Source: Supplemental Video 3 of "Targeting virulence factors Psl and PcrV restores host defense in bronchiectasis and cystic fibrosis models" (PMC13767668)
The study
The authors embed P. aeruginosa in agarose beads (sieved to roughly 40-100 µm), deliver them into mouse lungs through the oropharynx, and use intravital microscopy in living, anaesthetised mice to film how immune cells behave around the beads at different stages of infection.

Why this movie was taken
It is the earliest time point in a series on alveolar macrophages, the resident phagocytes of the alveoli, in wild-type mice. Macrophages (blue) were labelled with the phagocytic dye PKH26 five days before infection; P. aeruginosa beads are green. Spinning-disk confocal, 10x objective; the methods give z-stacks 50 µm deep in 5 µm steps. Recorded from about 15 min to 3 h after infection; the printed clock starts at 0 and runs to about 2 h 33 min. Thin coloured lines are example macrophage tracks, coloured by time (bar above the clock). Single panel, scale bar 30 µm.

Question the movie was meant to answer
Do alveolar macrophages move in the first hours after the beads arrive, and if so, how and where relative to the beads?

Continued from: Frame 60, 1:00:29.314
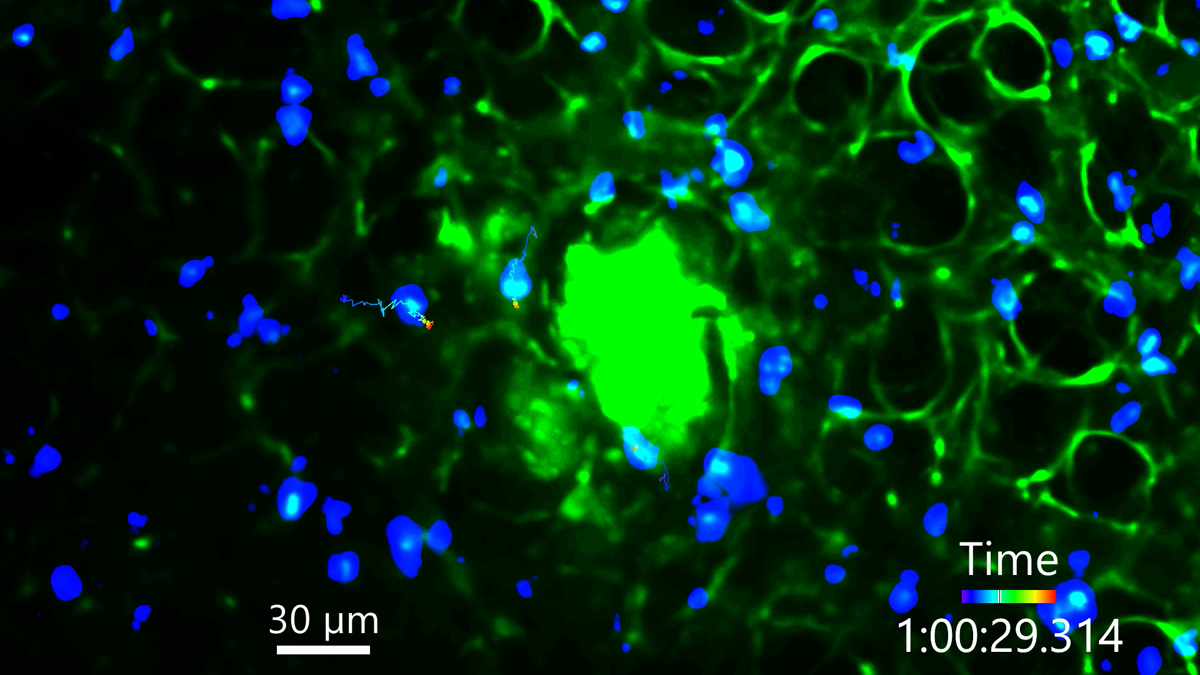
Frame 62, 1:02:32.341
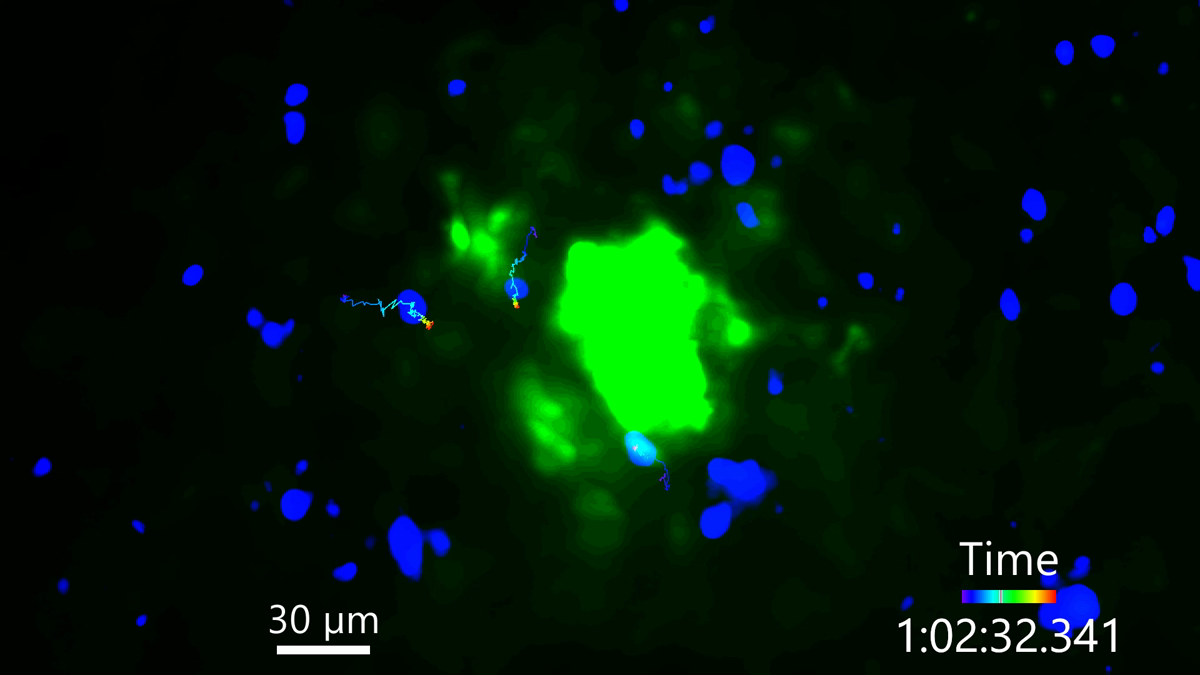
The macrophages show no clear new behaviour here; what changes is most likely how much of the lung is sampled. The first minute repeats the previous image exactly, so it says nothing about whether the cells were still. In the next image almost all alveolar walls have vanished together and many macrophages have disappeared or shrunk, far too fast and widespread for tissue loss, cell death or coordinated departure. A break in recording with refocusing to another depth is the likeliest cause, so smoother outlines and fewer cells do not show rounding or emigration, and more time may have passed than the clock shows.

The outer tracked macrophage and the one anchored at the bead's end keep their positions, so neither has left its site. The flank cell loses its teardrop tail and more than half its visible area, and its centre lies about 2-3 µm farther along its path, but a different slice could explain all of this. The third, rounded macrophage drops out of the cluster beyond the anchored cell; the irregular macrophage and its former partner remain as two bodies meeting at a narrow junction.

Distant macrophages lose their overlapping signal along with the walls, so that signal was probably autofluorescence and not swallowed bacteria. The anchored cell keeps its overlap, but the neighbouring bead's glow could contribute. The bead's dark cleft also disappears, supporting the depth explanation.

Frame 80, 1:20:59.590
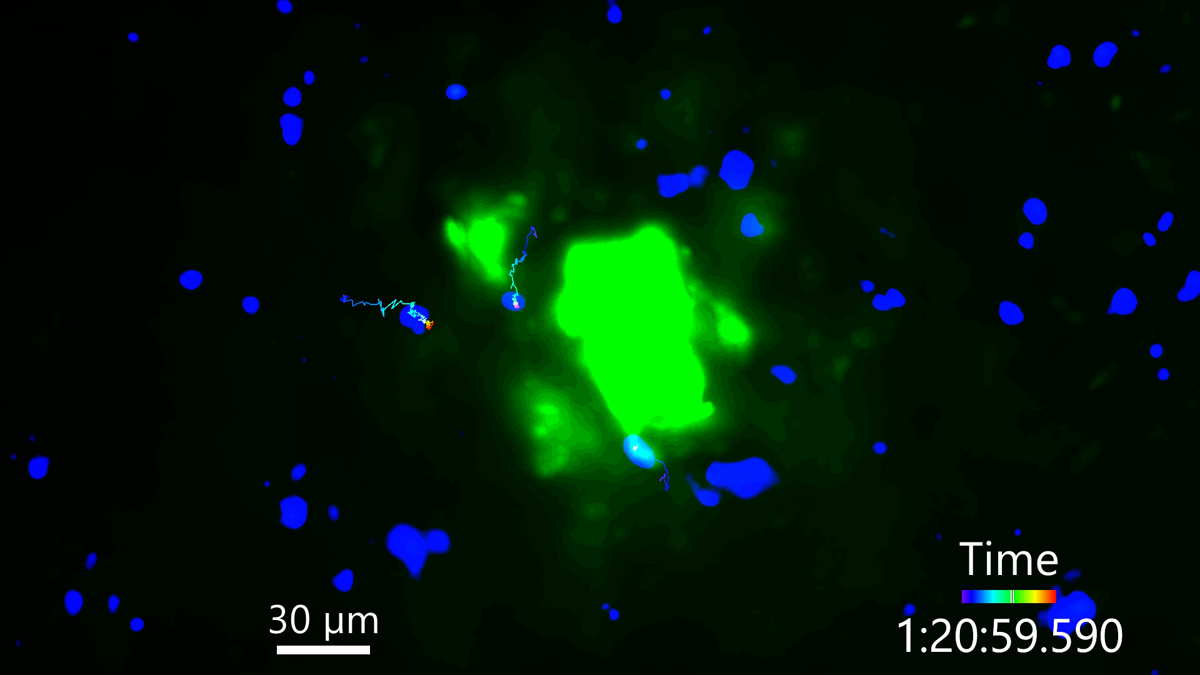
The macrophages near the bacteria are slowing to a halt or near it. In over 18 minutes the flank and outer tracked cells each shift only 3-4 µm, and distant cells drift about 1.5 µm the same way, leaving roughly 2-3 µm of their own movement. The flank cell creeps in small steps, one of them between about 1:09 and 1:12, and rests from about 1:16. The outer cell advances slowly and without a clear stop. Local cues may now be similar on all sides, or adhesion stronger, but neither is reported here. The anchored macrophage keeps its grip as a slim oval, still with no clear uptake.

Just beyond it, the irregular macrophage spreads broadly. Its former partner first moves up against it and then shrinks abruptly between about 1:09 and 1:12 to a tapered body at its side; retraction or partial exit from the imaged depth could explain this.

Distant macrophages still reshape locally without converging. In other work, many alveolar macrophages are sessile and anchored to the epithelium [PMC12890529], so staying put need not be a response to infection. The main bacterial mass does not shrink, so there is no sign of clearance. The smaller mass looks fuller, but blur explains that as readily as growth.

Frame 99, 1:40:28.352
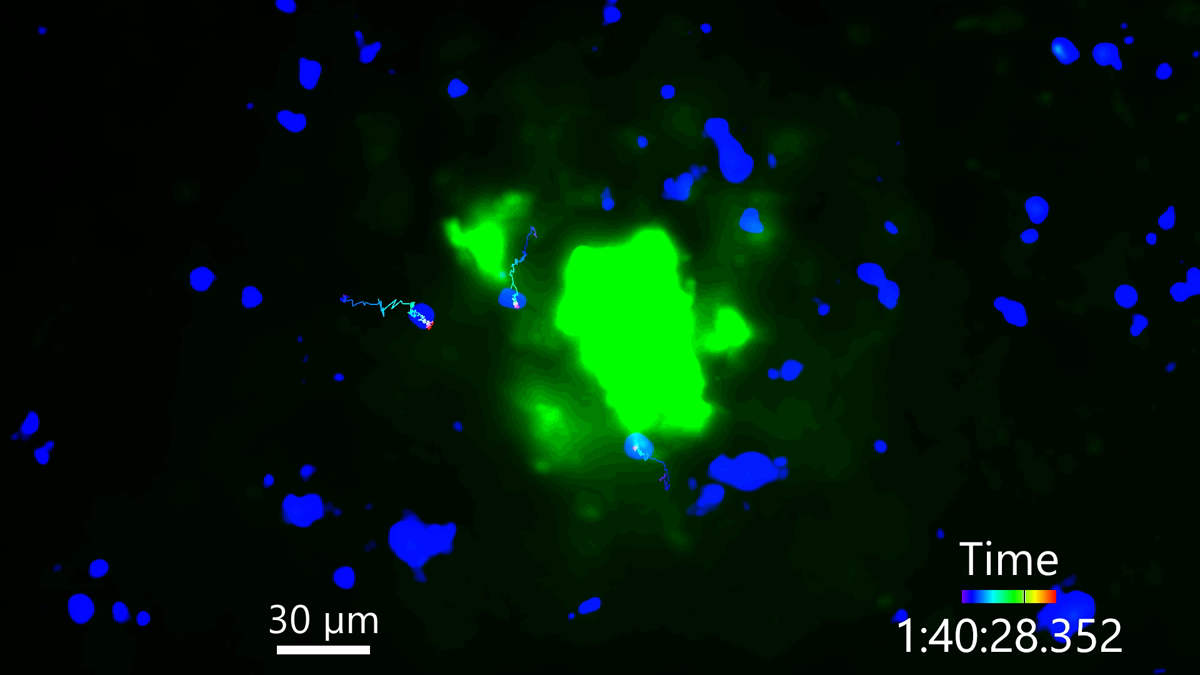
The macrophages at the bead hold still while their neighbours keep reshaping. The flank cell moves no more than the general jitter, so its arrest now holds for more than 20 minutes. The outer tracked cell, in contrast, creeps about 2 µm farther toward the bead, roughly 0.1 µm/min, several times slower than its average over the first hour. The anchored macrophage keeps its place at the bead's end and looks rounder only at the close, which fits cortical relaxation or rotation and shows no uptake.

Just beyond it, the irregular macrophage briefly forms one broad mass with its former partner near 1:24, then flattens by 1:27 and extends short side lobes. The partner is again a distinct body, so its earlier shrinkage was not a lasting loss.

Past the bead's opposite end, a small body appears beside a round macrophage by about 1:27 and is joined to it on and off from about 1:34, making the pair look like one elongated cell pointing away from the bacteria. Because the body was separate first, two cells touching, or an imaging ghost at that regular spacing, fits at least as well as a protrusion. There is no convergence on the bead. Spots within a bacterial patch sharpen and blur repeatedly, which indicates changing depth more than growth or clearance.

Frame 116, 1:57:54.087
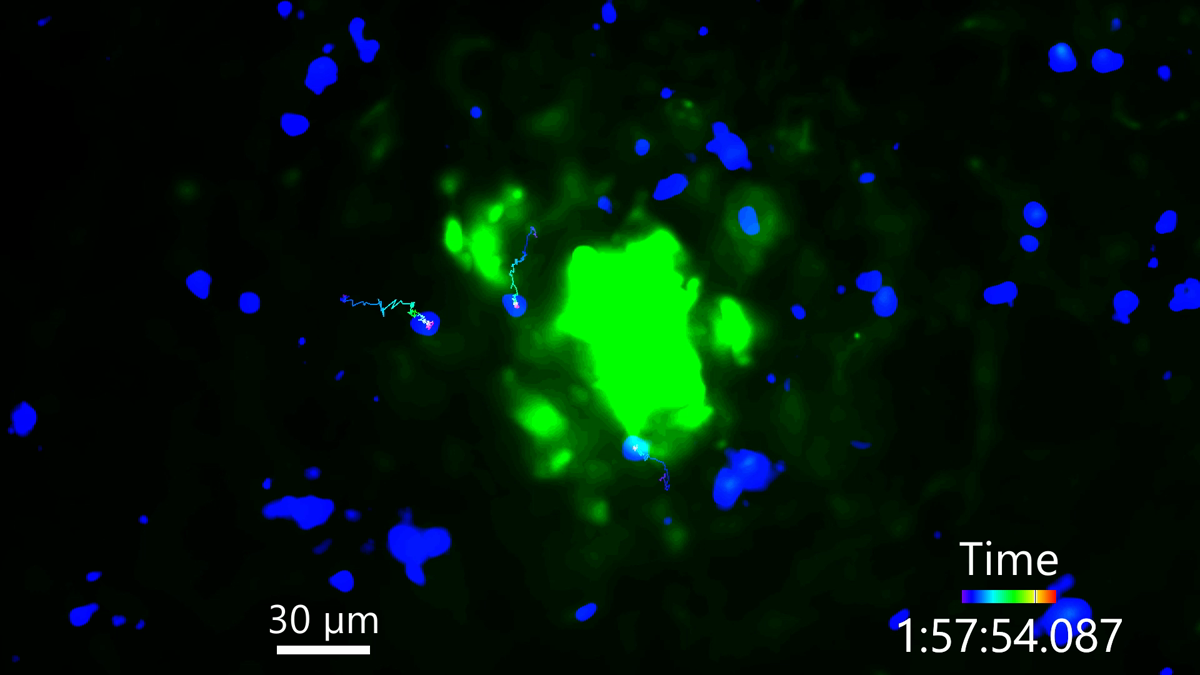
The macrophages near the bacteria keep their posts or barely creep, while those farther out reshape in place. The flank cell shifts about 2 µm in the same direction and by the same amount as cells beyond it, so this is tissue drift and not crawling. The outer tracked cell shares that drift but also advances about 2 µm of its own toward the bead, so its slow approach has not quite ended. The anchored macrophage draws from round to oval and ends compact at the bead's tip, which fits small cortical contractions during adhesion.

Beside it, the irregular macrophage and its former partner meet again from about 1:46, and by the end form one compact mass as the side lobes shorten. Their repeated contact suggests a lasting association, though overlap in depth remains possible. Well away from the bead, a three-lobed macrophage keeps its outline apart from a brief separation of one lobe near 1:44, while another flattens and seems to lengthen by about 1:55. That extension reaches to about 12 µm, where isolated spots ring bright cells, so an imaging ghost may contribute. Neither moves toward the bead.

The bacterial patches resolve into separate bodies and the bead's edge near the anchored cell looks notched, but similar sharpening came and went earlier, so this probably reflects depth and not clearance.

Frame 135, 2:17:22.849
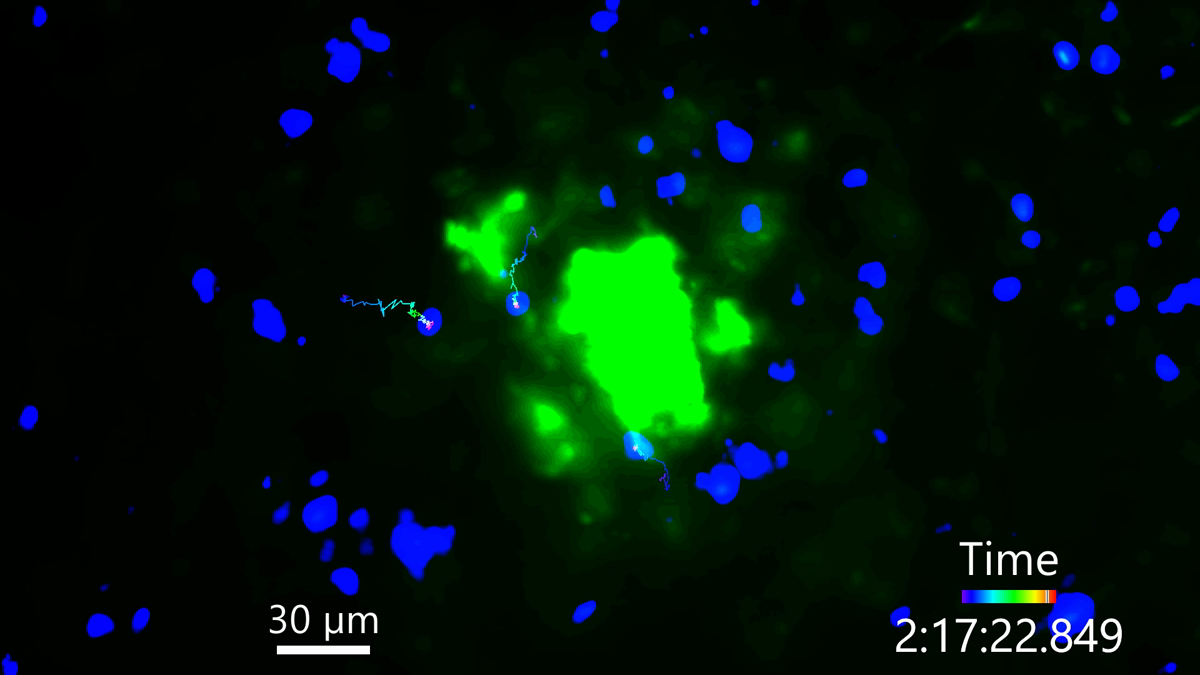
The macrophages nearest the bacteria still hold their sites, while others keep remodelling and swapping contacts. The outer tracked and flank cells shift only 1-2 µm, within the general jitter, so the outer cell's slow creep has now almost stopped. The anchored macrophage lengthens into an oval by about 2:01 and stays so, still at the bead's tip. This would fit spreading during adhesion, but shows no uptake.

Beside it, the compact mass divides by about 2:07 into two bodies joined at a narrow border, so the pair had met without merging. Farther out, the flattened macrophage rounds up by about 2:02, ringed by small separate bodies at nearly equal distances. One of these marks where its extension had reached, so the lengthening may have been an imaging ghost or an overlapping neighbour as much as a protrusion. Behind the outer tracked cell, a second body appears beside a small macrophage at about 2:02, and they form one elongated body by the end. It lies toward the bead, but a neighbour entering the imaged depth is as likely as a protrusion.

The bead's notch fills in as the bacterial patches blur, supporting depth over clearance.

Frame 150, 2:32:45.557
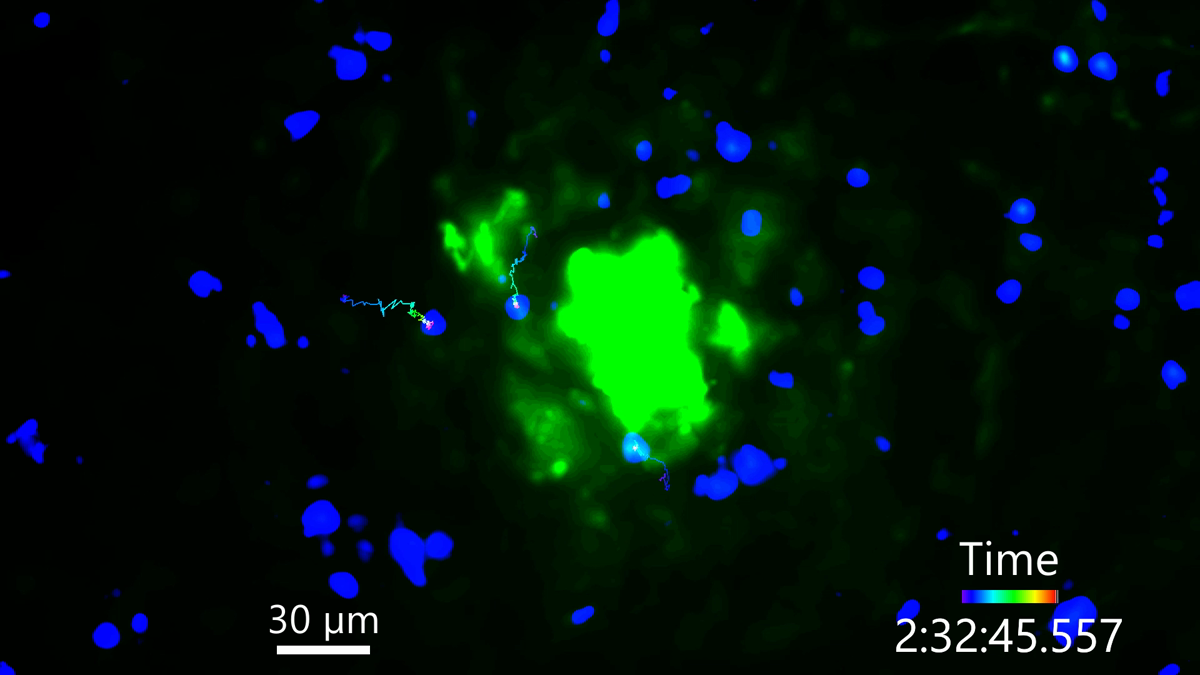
The macrophages close to the bacteria finish the recording almost still, with the outer tracked cell and the flank cell moving only about 1 µm. The anchored macrophage stays at the bead's tip and rounds slightly, with no clear uptake, and the joined pair beside it keeps its narrow border.

Remodelling continues farther out. Behind the outer tracked cell, the elongated body grows a third arm by about 2:20 and is slim again by about 2:30, a small body remaining where the arm had been, so it was either withdrawn or never part of the cell. A distant round macrophage is joined by a second body at about 2:25 and ends as one larger irregular shape centred roughly 7 µm from its starting place; renewed protrusion or contact with a neighbour could explain this, and it does not approach the bead. In the last three minutes the three-lobed macrophage resolves into an elongated body touching a round one, so it may have been two cells in contact all along.

Bacterial patches split into finer pieces as alveolar walls faintly reappear, so depth remains likelier than clearance.

Overall, the drawn tracks span roughly 15-30 µm, mostly covered in the first 70 minutes. One macrophage reaches the bead, one approaches but ends well short, and one crawls past it, while most others stay local without surrounding it.

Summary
Alveolar macrophages crawl over the air-space lining and engulf inhaled microbes, but this bacterial mass is far too big for one cell to swallow. For the first 15 min of the clock (about 15-30 min after infection) they mostly stayed in place. From about 18 min, the macrophage off the bead's end crawled toward it, reaching it by about 32 min and staying there, with changes in shape that fit adhesion. The outer tracked cell approached in bursts for about an hour, then crept about 7 µm more, mostly before 1:58. The flank cell crawled alongside the bead until about 1:16 and then rested. Most other macrophages changed shape or touched neighbours without converging. Actin-driven protrusion and rear contraction probably underlie this, but neither was labelled. Alveolar walls and many macrophages appeared by 0:41-0:59 and vanished just after 1:01, straight after a repeated image, most likely through a pause and refocusing, so changing cell counts do not show recruitment or loss. Small spots ring several bright macrophages about 11-13 µm out, probably imaging ghosts, so some apparent processes there are doubtful. Neither uptake nor clearance was demonstrated: the bead's brightest area falls by about a quarter, but the haze around it also dims.

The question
Partly answered. Some macrophages do move early, in short steps up to about 1-2 µm/min, mostly before 1:16. Comparing 0:00 with 0:41 and 0:59 shows this best; comparing 1:21 with 2:33 shows the later near-arrest. Net displacements are roughly 14 µm for the cell reaching the bead, 29 µm for the outer cell (which ends about 40 µm short) and 25 µm for the flank cell, which ends no closer to the main bead and farther from the smaller mass. The wider population shows no clear attraction: of 20 labelled bodies followed through the first hour, four moved more than 2 µm toward the bead and four away. After 1:03 seven of 20 moved inward and one outward, a weak bias that slight tissue shrinkage could also give. In the series' 6-hour movie, from a separate recording, macrophages already crowd around the bead, so gathering may mostly come later. Three chosen tracks, unstable depth and no sterile-bead control prevent a claim of chemotaxis.

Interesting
1. Slowing at a distance. The flank cell stops without touching the main bead, and the outer cell slows from about 0.35 to 0.1 µm/min while still about 45 µm away. They may lose a gradient, meet a stop signal or reach a barrier such as an alveolar wall. The slowing is fairly certain, its cause unknown. Test: track all cells around sterile and bacterial beads, with the epithelium labelled.

2. Neighbours respond differently. Two touching macrophages part: one reaches the bead, while the other stays back and repeatedly meets another cell. This could reflect different receptor states, alveolar geometry, local communication, or a mix of mobile and sessile cells; epithelium-anchored sessile alveolar macrophages are known in live mouse lungs [PMC12890529]. The divergence is clear; lasting contact is only moderately certain. Test: membrane reporters, calcium imaging and higher-resolution stacks.

3. Prolonged contact without visible clearance. The anchored macrophage stays about two hours at one site, overlapping bacterial signal. It might be sampling, shielding the surface or failing to engulf its target. Residence is confident, function is not. Test: pH-sensitive bacteria, three-dimensional imaging and local macrophage depletion.

